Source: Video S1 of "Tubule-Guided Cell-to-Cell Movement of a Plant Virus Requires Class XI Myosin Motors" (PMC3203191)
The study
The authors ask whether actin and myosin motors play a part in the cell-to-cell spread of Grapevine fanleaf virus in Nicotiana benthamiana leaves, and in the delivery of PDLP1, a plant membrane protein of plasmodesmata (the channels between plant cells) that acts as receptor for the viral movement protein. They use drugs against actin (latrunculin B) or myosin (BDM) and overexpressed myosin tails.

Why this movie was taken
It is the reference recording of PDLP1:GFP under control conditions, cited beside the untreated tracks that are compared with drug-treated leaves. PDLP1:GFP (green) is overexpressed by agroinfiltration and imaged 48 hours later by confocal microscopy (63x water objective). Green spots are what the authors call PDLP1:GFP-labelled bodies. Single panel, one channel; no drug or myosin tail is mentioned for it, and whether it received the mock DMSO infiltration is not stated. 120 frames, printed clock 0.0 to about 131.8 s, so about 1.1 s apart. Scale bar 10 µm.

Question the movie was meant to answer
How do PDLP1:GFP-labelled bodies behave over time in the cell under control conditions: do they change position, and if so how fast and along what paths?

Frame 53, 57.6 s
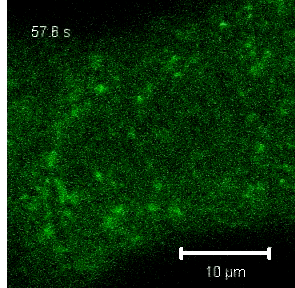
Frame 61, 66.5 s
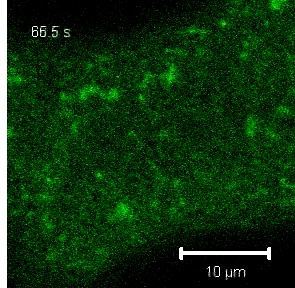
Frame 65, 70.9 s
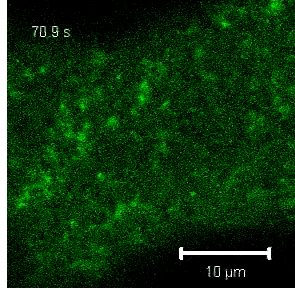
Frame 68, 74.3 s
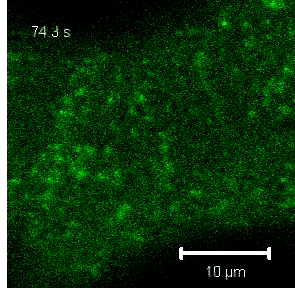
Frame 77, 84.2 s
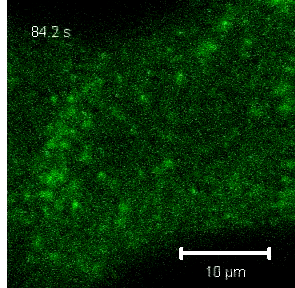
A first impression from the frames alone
A fixed lower-cortex site keeps collecting PDLP1:GFP and is where the fast late group ends. Seen: a bright patch lies at almost the same place, apart from slow drift, in nearly every sampled frame from about 48 s to the end (frames 45, 55, 58, 61, 69, 77, 82, 86, 89, 92, 96, 103, 116, 120). Its size and shape vary from a compact body to a patch of 2-3 µm. Before this a looser oblique band lies in roughly the same area. The fast mid-cell group also ends there at 131.9 s. The notes describe the patch at 59.9-66.5 s and the final arrival, but do not link them as one site. Inference: this could be a node where actin bundles meet and carriers pause, an ER or Golgi-rich hub, or an anchored delivery site such as a pit field. A single parked body crossed by unrelated carriers is the plain alternative.

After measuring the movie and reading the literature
A parked green body near passing traffic
One green spot near the lower edge of this plant cell stays in place for the whole two-minute film, its neighbours bunch up on it once and loosen again, and one fast spot clearly reaches it at the end, but at least three other spots are just as steady and tests do not show that it collects material more than other places do.

Plant Golgi stacks and related bodies alternate between fast actomyosin runs and long pauses. The question is whether the lower-cortex patch in this PDLP1:GFP movie is more than that: a fixed place that keeps collecting bodies. The tests that claim needs are comparison with other sites, repetition, and markers. The comparisons mostly came out against it; repetition and markers cannot be tested with one movie and one channel.

What is seen, in one cell, is a body that stays within about 0.1 µm after drift correction. It is there from frame 1, not from frame 45. Of seven other parked bodies, three are just as steady. The patch is larger than the two brightest of these.

There is one gathering. A row of neighbours closes onto the site by about frame 58, local signal rises, and within about ten frames it is back to its earlier level. Comparable brightness excursions occur at four of the seven other bodies, the compaction is no stronger than at random centres, and bright visitors are not commoner than elsewhere. Core signal does not climb in the second half. After correction for falling cell brightness it does rise over the whole film, as it does at another parked site. A suspected joint loss of lower-cortex bodies also failed: 5 of 17 below against 3 of 9 above.

One of two late arrivals is supported. A body comes down the mid-cell route at 4.2 slowing to about 2.3 µm/s in frames 116-120, and the site brightens at 119-120 more than in any null window, although partly recovering from a dip. The earlier one, at frame 114, lacks a clear brightness step, so its apparent stop may be the resident body. Slowing also occurs 7.5 µm from the site. Activity drops just below the site, but bodies are seen there, a bend out of focus is possible, and the film ends.

The source paper draws runs joined to parked tangles in Fig 3B and shows that LatB or BDM nearly abolishes movement; in the passages read it does not discuss a collecting site. The nearest opened paper, PMC5853478, describes temporary Golgi clusters that dissolve in seconds. What remains new is one instance with PDLP1:GFP.

I conclude that this is most likely a parked body or small cluster beside a route. Cause and anchor are untested. A capture node or pit-field delivery site is not shown.

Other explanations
1) Stable capture node (actin junction or ER-rich hub). For: fixed place, large patch, 1 gathering, 1 supported arrival. Against: gathering, visits and slowing are not above controls, gathered signal disperses, 3 of 7 other bodies are as steady. Actin or ER marker test cannot be run. About 8%.
2) Projection or focus: the route bends out of the optical section near the cell edge, so bodies seem to slow and end. For: site is near the edge, weak activity just below. Against: bodies are seen below the site; a mid-route track also slows away from the edge. No z data. About 10% as the main cause of the late ending; may contribute to rival-free reading too.
3) Plasmodesmal delivery site or pit field. For: PDLP1 ends up at plasmodesmata. Against: no wall, callose or plasmodesmal marker, changing shape. About 2%.
4) Noise, drift or display artefact as the source of the fixed site: excluded.

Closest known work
Nearest opened: PMC5853478, Golgi bodies in Arabidopsis lines with mRFP-AtCASP form temporary clusters or chains that dissolve after a few seconds. Same: reversible clustering. Differs: golgin overexpression, Arabidopsis, no fixed site. Left as new here: only an instance with PDLP1:GFP in N. benthamiana, n = 1.
PMC13680970 (opened): N. benthamiana organelles tracked as linear runs and wiggling pauses. Same: run and pause. Differs: other cargo, no site analysis.
PMC7322076 (opened): discusses the stop-and-go (dock, pluck and go) model but itself finds exit sites moving with Golgi stacks, which does not favour fixed exit sites as anchors. Differs: no PDLP1, no collecting site.
PMC59480 (Nebenführ 1999): not in the open collection, known only through citations.
PMC4033215: abstract only, persistent ER elements.

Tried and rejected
Onset at frame 45. Net accumulation. Raised visit rate. Gathering unusually strong against random centres. Site-specific slowing (late3 slows 7.5 µm away). Second late arrival, frame 114: no clear brightness step. Regional loss of lower parked bodies: 5/17 against 3/9. Automated flow correlation: inconclusive. Complete end of the stream: movie stops. Not runnable: markers, photobleaching, other cells.

